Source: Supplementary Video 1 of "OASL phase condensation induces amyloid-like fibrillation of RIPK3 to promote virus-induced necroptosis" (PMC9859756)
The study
The authors examine the interferon-inducible protein OASL (OASL1 in mice) in virus-infected cells, including how it is distributed and how it behaves physically, and ask whether it has a part in virus-induced necroptosis, a form of cell death.

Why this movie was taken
It is a FRAP (fluorescence recovery after photobleaching) test in a live mouse primary tail fibroblast lacking endogenous Oasl1 and expressing OASL1–mCherry (red). The cell was infected with MCMV-M45mutRHIM, a necroptosis-sensitive mutant murine cytomegalovirus; the label reads 6 h post-infection. The focus was chosen using SYTO 45, a nucleic acid dye, but only red is visible in the frames supplied. The dashed white rectangle marks the area bleached with a 560 nm laser, covering part of one bright focus. Single panel, Airyscan microscope, 37 °C. The printed clock runs from 00:00 (Pre-Bleach) to 01:59 (min:sec); the methods state 2-s intervals, though the file has 120 frames. Scale bar 10 µm.

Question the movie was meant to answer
What happens to the OASL1–mCherry signal in the marked area and in the rest of the focus over about two minutes around bleaching?

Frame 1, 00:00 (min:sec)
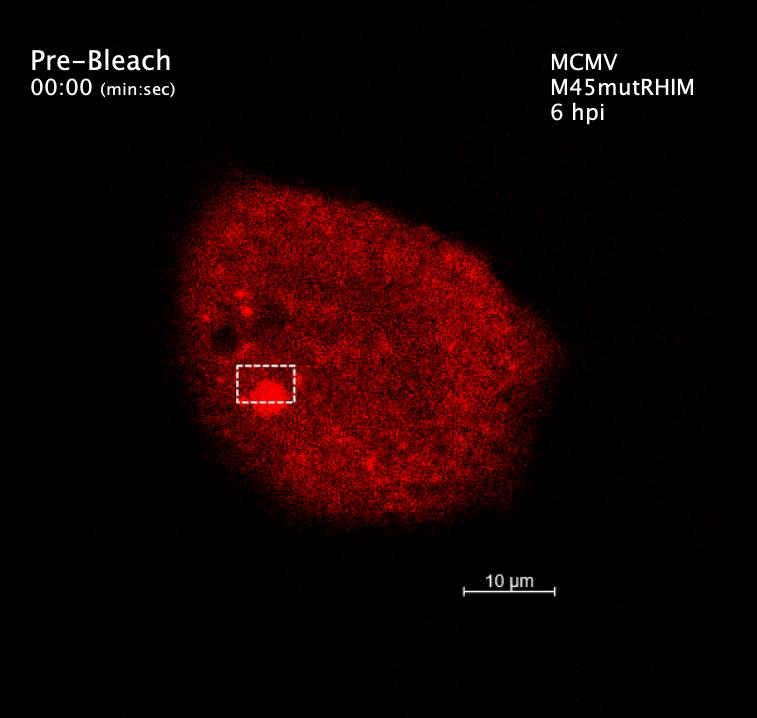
OASL1, an interferon-induced relative of the OAS enzymes that binds double-stranded RNA and carries ubiquitin-like domains, occupies two pools in this infected fibroblast: a dilute pool throughout the cell and a concentrated one in foci. OASL1–mCherry fills the cell with a grainy haze and gathers in one roughly round body about 4 µm across, with a few much smaller foci nearby. The large focus sits near the top of the display range, so its true excess over the haze is larger than it looks. Two small areas close to these exclude the protein and are probably vacuoles or other organelles. The nucleus cannot be outlined from this signal alone.

In wild-type MCMV, the RHIM of M45 blocks ZBP1–RIPK3 signalling. The mutant lacks that brake, so infected cells can proceed through RIPK3 and MLKL to membrane rupture. At 6 h this cell still has a defined edge and retains its diffuse OASL1, so it shows no sign of having ruptured.

The round shape would suit a liquid-like condensate, perhaps built on RNA, but a solid aggregate can also look round. Bleaching about two-thirds of the focus will test this. If molecules move within it, the bleached part should regain signal while the unbleached part loses some; exchange with the dilute pool would also refill it, but without draining the unbleached part. A fixed assembly would keep a sharp dark cut.

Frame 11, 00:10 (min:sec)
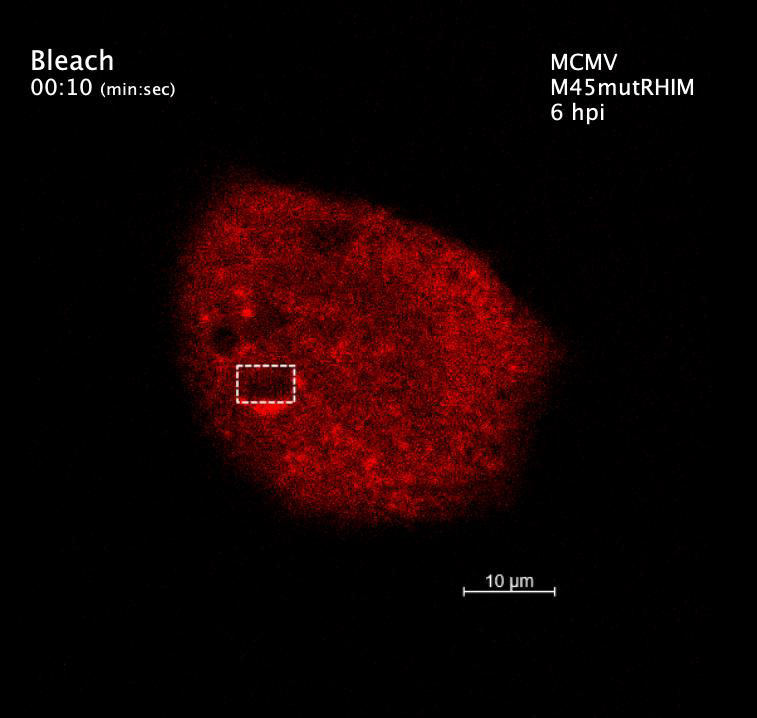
The OASL1 focus holds steady until the laser hits. Through 00:08 it keeps its size, brightness and position, and its small neighbours stay in place, so there is no growth or fusion on this timescale. At 00:10 bleaching destroys the mCherry in the marked part, but the OASL1 itself presumably remains there, now invisible. The unbleached cap still shines and meets the dark part at a sharp edge, so tagged molecules have not yet visibly mixed across the focus. It is too early to call the assembly solid, since slow mixing would look the same in this first image.

The two OASL1 pools already behave differently. The bleached part of the focus falls below the brightness of the cytosol, while the haze around it inside the rectangle loses only about a fifth. Dilute molecules have probably begun to refill the rectangle already, whereas the focus holds its bleached OASL1 in place.

The dilute pool is also bleached in a second, unmarked place: a patch about 5–6 µm across appears in the same image, about 18 µm from the focus near the cell margin, at roughly half its former brightness. It is probably a reference bleach. It has no focus in it, so its refilling will report how fast dilute OASL1 moves.

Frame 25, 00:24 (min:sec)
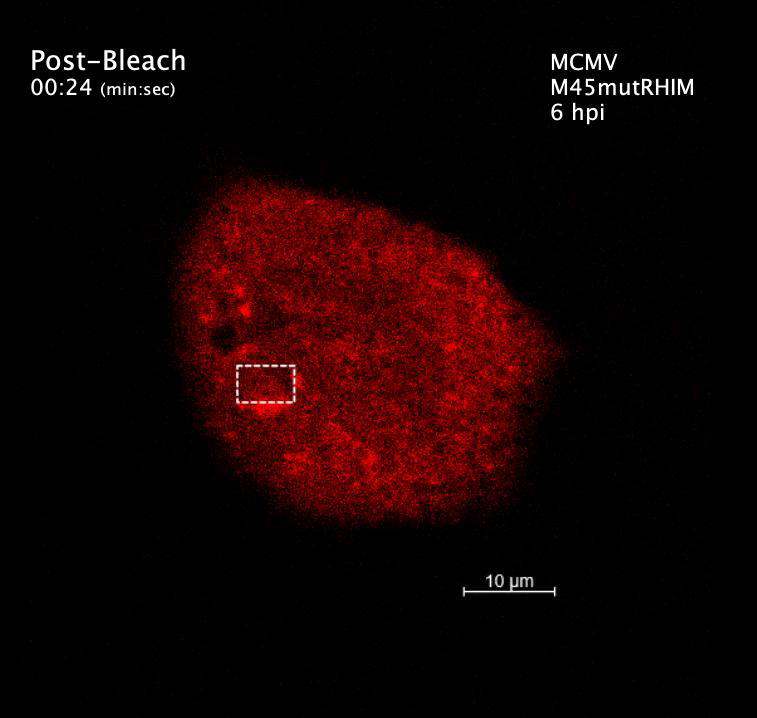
OASL1 is mobile in both pools, but much slower in the focus. In the second bleached patch, out in the cytosol, the haze climbs back with a half-time of only about 3–4 s and has made up roughly half its loss by 00:24. The marked part of the focus rises more gradually: still dark at 00:12, level with the surrounding haze by about 00:17–00:20, and by 00:24 some 20% above it, about a third of the way back. Binding inside the focus probably slows the exchange. Intact OASL1–mCherry must be arriving, because new synthesis is too slow; a fluorophore's own return from a dark state could add a little, but should not differ so much between the two places.

The refilling is close to even across the bleached part, with only a slight lead beside the cap in the first seconds. Tagged molecules spreading from the cap alone should have advanced as a front. The cap, half the area of the bleached part, loses only about 3–4% beyond the general imaging loss, too little to supply this gain. Most of the new OASL1 therefore probably comes from the cytosol, or from unbleached focus above or below the imaged plane.

A rigid, fully locked aggregate now looks unlikely. Two of the small neighbouring foci start to move apart.

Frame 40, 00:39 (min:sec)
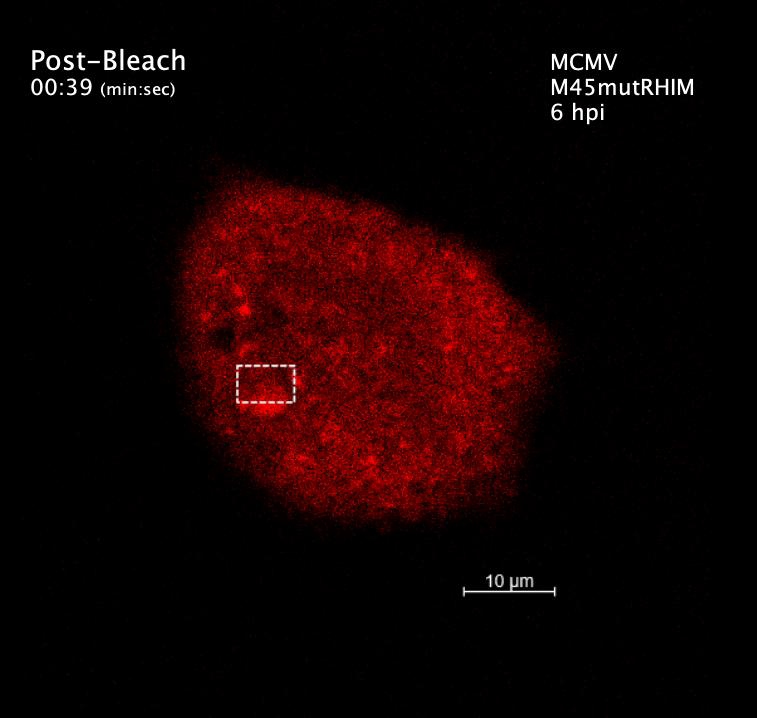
OASL1 keeps accumulating where its bleached copies sit, so it is entering the focus itself and not just the haze around it. By 00:39 the marked part has made up about half its loss and stands about half as bright again as the surrounding haze. Dilute protein alone should level off near haze brightness, so this excess means binding or partitioning sites in the focus are taking up intact OASL1–mCherry.

The new signal spreads fairly evenly over the marked part, out to within a few tenths of a micron of the old edge, and steps up only close to the cap. The cap looks softer, but once the slow fading of the whole cell is allowed for it stays nearly constant. The summed signal of the imaged focus has risen severalfold since the bleach, which mixing within it could not do. OASL1 therefore probably arrives mainly across the boundary of the focus, with some mixing from the cap.

Even refilling over tens of seconds, far slower than in the cytosolic patch, suggests that release from binding sites, perhaps on RNA, sets the pace. Recovery is incomplete, so an immobile fraction is still possible.

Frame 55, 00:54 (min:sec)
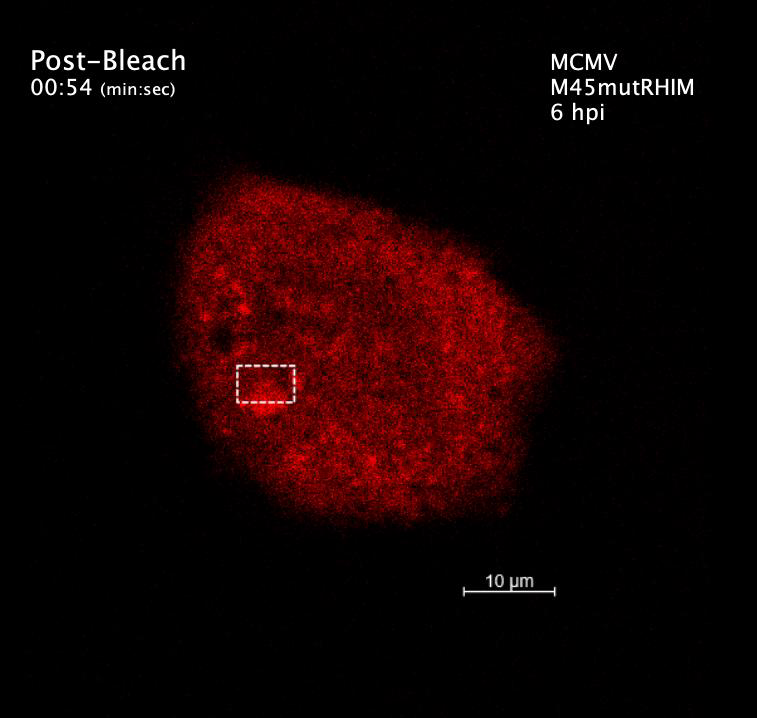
OASL1 continues to return and the outline of the original body reappears, about 4 µm across. The marked part has now made up roughly 60% of its loss. It is still gaining in this interval, at a slower pace as the deficit shrinks. The cut has become a shallow step, with the marked part about three-quarters as bright as the cap.

The cap has not given up signal to match: its slight fading follows that of the rest of the cell. The evening-out therefore comes mostly from the dark part filling, and not from intact and bleached molecules being shared out within one closed body. With two-thirds of the imaged focus bleached, internal sharing alone would leave both parts near one-third of the original, and the marked part is already well past that. Exchange with the cytosol is the likeliest supply, with unseen focus above or below the plane a possible addition. This weakens the case for a large immobile fraction, though a smaller one remains possible.

The two small foci nearest each other drift further apart. The cell margin farthest from the focus has drawn in by about half a micron since the start, while the opposite edge holds. The cell shows no sign of rupture.

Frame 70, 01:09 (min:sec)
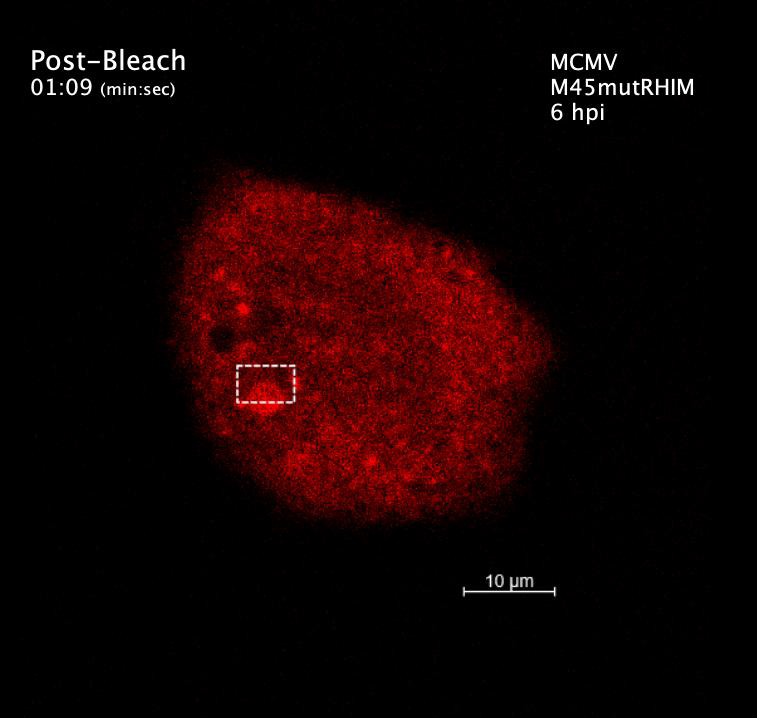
OASL1 exchange in the focus is slowing but has not finished. By 01:09 the marked part has made up about 70% of its loss, up from about 60% fifteen seconds earlier, and it remains about a fifth dimmer than the cap. On the raw images this rise is partly hidden because imaging is slowly fading the whole cell.

The focus remains a rounded body about 4 µm across with a clear boundary against the haze, so OASL1 is mobile yet preferentially retained, as expected for an assembly held by many weak, reversible contacts. Reversible binding to clustered sites, for example on double-stranded RNA, would give the same picture. A fraction that stays bound cannot be excluded.

The far strip of the rectangle, beyond the focus, is still dimmer than before the bleach. It was as bright as its surroundings at the start, so an organelle that excludes OASL1 is unlikely; it more probably holds a little slowly exchanging OASL1. The small foci neither merge with the large one nor disperse, although two have moved apart to about 2.6 µm from 2 µm. The cell remains intact.

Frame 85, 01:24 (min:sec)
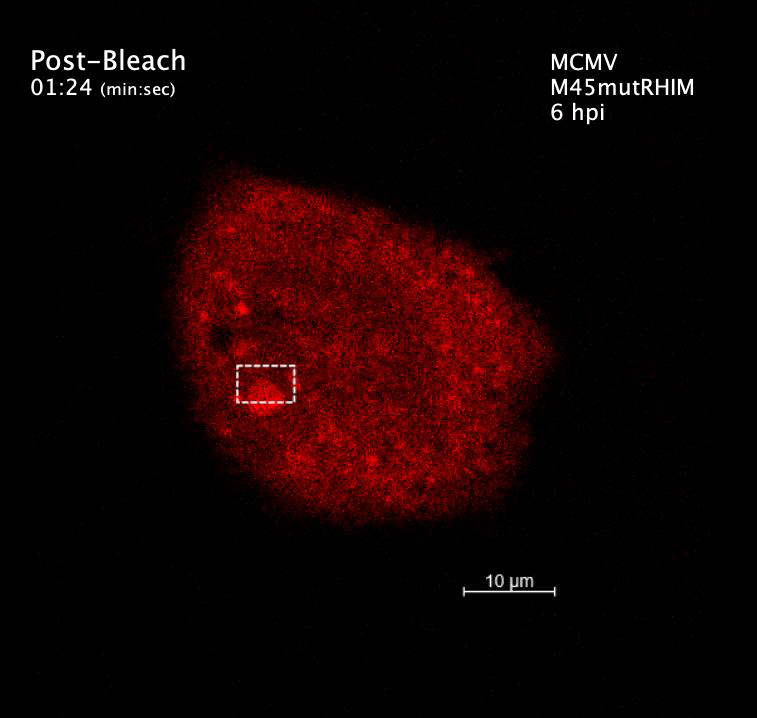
The OASL1 focus changes little to the eye over these 15 s, but intact OASL1 is still trickling in. Once the fading of the whole cell is allowed for, the marked part rises from about 70% to 75% of its loss made up. The focus stays a rounded body about 4 µm across, and its marked part remains some 15% dimmer than the cap.

The slow continuing rise and the steady cap together hint at where the signal comes from. The bleached area is a small part of this cell, so the large cytosolic pool can keep supplying intact OASL1 and carry the focus back toward its original brightness. Mixing inside a closed focus would instead have stopped early, with both parts well below the level now reached. Internal mixing may still contribute, but is unlikely to dominate.

The dim strip beyond the focus is filling slowly too. The small foci stay separate and the cell keeps its diffuse OASL1, with no sign of rupture.

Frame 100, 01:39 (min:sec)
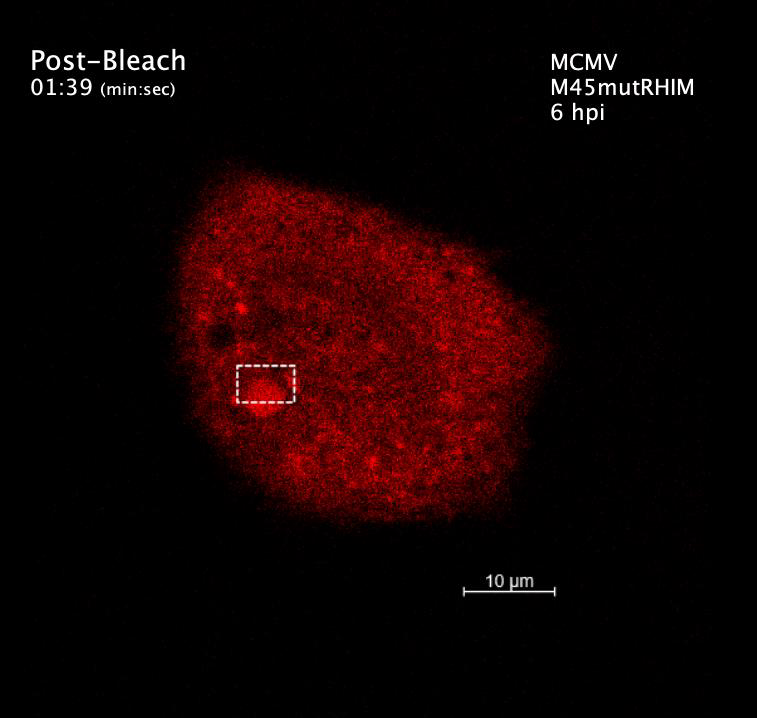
The OASL1 focus is now close to a plateau. Intact OASL1–mCherry in the marked part gains only a few per cent over these 15 s, reaching a little under 80% of its loss made up, and the cap does not change beyond flicker. The marked part remains about 12% dimmer than the cap, although the two were alike before the bleach, so OASL1 is not yet evenly spread. The original brightness was near the top of the display range, so the true recovery is somewhat lower.

The half-time of the focus recovery is about 20 s, against 3–4 s for the patch bleached in the cytosol. That gap would suit OASL1 staying bound for tens of seconds before release, perhaps on RNA. A diffusion coefficient cannot be read from it, because the marked part filled almost evenly and not as a front spreading from the cap.

The dim strip beside the focus is faint but still present, the small foci neither fuse nor dissolve, and the cell still retains its diffuse OASL1.

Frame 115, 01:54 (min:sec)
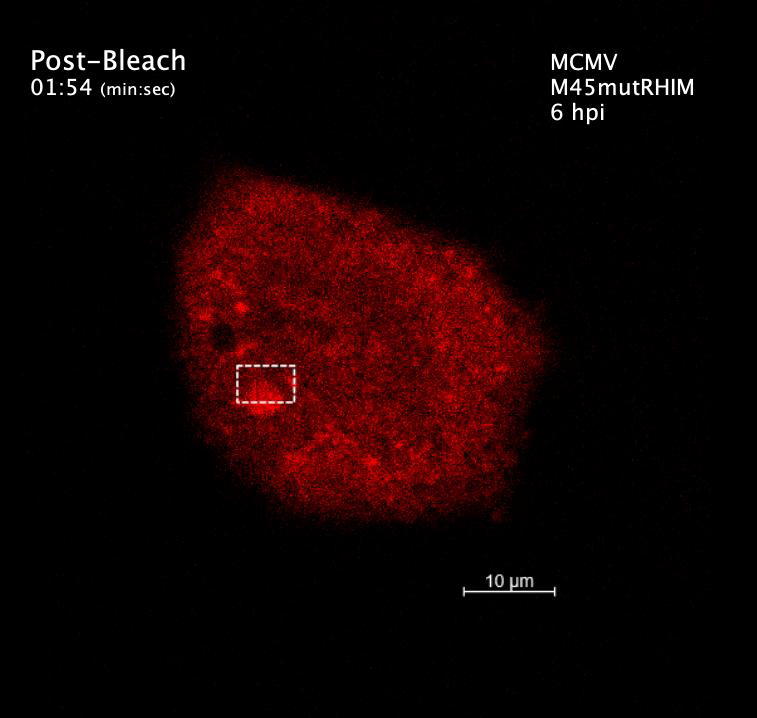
The OASL1 focus stays near its plateau, a rounded body about 4 µm across with only a shallow brightness step left inside it. Over the whole record the marked part has made up about 80% of its loss, with a half-time of about 20 s, while the cap has lost little beyond what the rest of the cell lost to imaging. That pattern is best explained by OASL1 exchanging between the focus and the dilute pool, with internal mixing a smaller part. Unbleached focus outside the imaged plane may also have fed in.

This argues against a rigid aggregate but does not by itself show a liquid. In half-bleach tests elsewhere, preferential mixing inside liquid condensates dims the unbleached part clearly, while proteins that simply bind clustered sites dim it little (PMC9758202). Here the cap dims little after the bleach, although its starting level is too near the display ceiling to measure the full loss. Reversible binding to clustered sites, perhaps on RNA, therefore remains possible.

A mobile assembly could let OASL1 and partners such as RNA, or possibly ZBP1 and RIPK3, meet and rearrange, but no partner is labelled here. The small foci never fuse. The cell keeps its diffuse OASL1 and shows no rupture, so the movie addresses the focus's physical state, not its role in necroptosis.

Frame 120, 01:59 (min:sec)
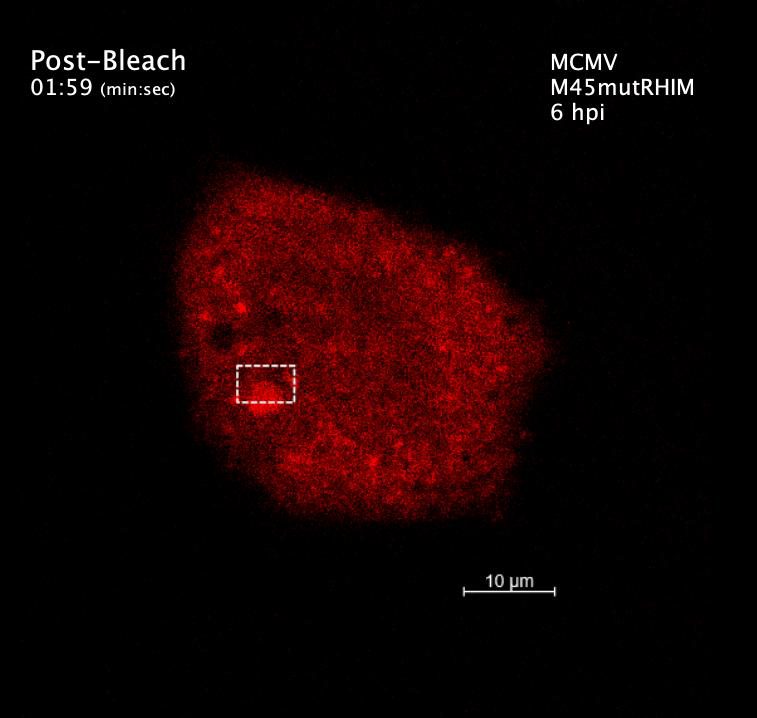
OASL1 did not visibly redistribute in these last 5 s. The focus ends the record as one rounded body about 4 µm across, with a clear edge against the dilute pool and its marked part still slightly dimmer than the cap.

For the question asked, the marked part of the focus regained most of its signal, while the unbleached cap faded only about as much as the rest of the cell. OASL1 is therefore mobile in the focus yet concentrated there, and most of what returned probably came from the dilute pool. How much came from unbleached focus outside the imaged plane, and whether a small fraction stays bound, remain open.

The 20 s half-time would double if images were really 2 s apart; the contrast with the several-fold faster cytosolic patch would not change. The cell retains its diffuse OASL1, so any necroptotic rupture lies outside this record.

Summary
OASL1, an interferon-induced protein related to the OAS enzymes, occupies a dilute pool and a concentrated focus about 4 µm across in this infected fibroblast. The focus is stable until 00:10, when bleaching of about two-thirds of it leaves only an unbleached cap bright. A second, unmarked patch of cytosol is bleached at the same moment and refills with a half-time of about 3–4 s. The marked part of the focus refills more slowly, with a half-time of about 20 s: a third of its loss is made up by 00:24, half by 00:39, 70% by 01:09 and about 80% at the end. It fills almost evenly rather than as a front spreading from the cap.

The cap fades only about as much as the rest of the cell, roughly 10% from imaging. OASL1 therefore probably enters the focus mainly from the dilute pool and is held there for tens of seconds by reversible contacts, perhaps with RNA. The cell keeps its diffuse OASL1 throughout and shows no rupture.

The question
The marked part of the focus loses its signal at 00:10 and recovers most of it, while the unbleached cap stays nearly constant once imaging loss is allowed for. The sharp cut at 00:10, the even refilling at 00:24 and 00:39, and the rebuilt body at 01:09 show this best. OASL1 is therefore mobile and a fully rigid aggregate is unlikely.

The movie answers clearly that the signal returns, and largely where it comes from. Mixing within a closed focus would leave both parts near one-third of the original level, so supply from outside the imaged focus must dominate: the cytosol, perhaps with unbleached focus above or below the plane. At 01:59 the marked part is still about 12% dimmer than the cap, through unfinished exchange or a small bound fraction. The focus began near the top of the display range, so the true recovery is somewhat below 80%. Recovery does not by itself prove a liquid, and reversible binding to clustered sites would look similar.

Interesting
The second bleached patch lies about 18 µm from the focus, near the cell margin, and starts at about half its former brightness. Most of its return is over within about 10 s, but it ends 10–15% below its start, so part of the dilute pool may move slowly or be depleted. I am confident it was bleached and unsure whether it was a planned reference.

The small foci are not fixed. Two close together near the vacuole-like area separate steadily from 2.0 to about 2.8 µm, as one moves about 1.7 µm and dims slightly; both persist to the end. Cytoplasmic flow or transport could do this. Fast three-dimensional tracking would tell.

A dim strip borders the large focus on its bleached side after 00:10 and recovers only partly. It was not dim before bleaching, so it is probably slowly exchanging OASL1 and not an organelle that excludes the protein. My confidence is moderate. Bleaching this area alone would test it.

The cell margin farthest from the focus draws in steadily by about 1.2 µm between 00:00 and 01:59, while the opposite edge holds and the large focus shifts about 0.5 µm in the same direction. Drift of the whole field is therefore unlikely. Infected cells can contract before dying, but normal edge movement or focus drift would look similar. Longer imaging with a membrane marker and a death dye, with and without a RIPK3 inhibitor, would test it.

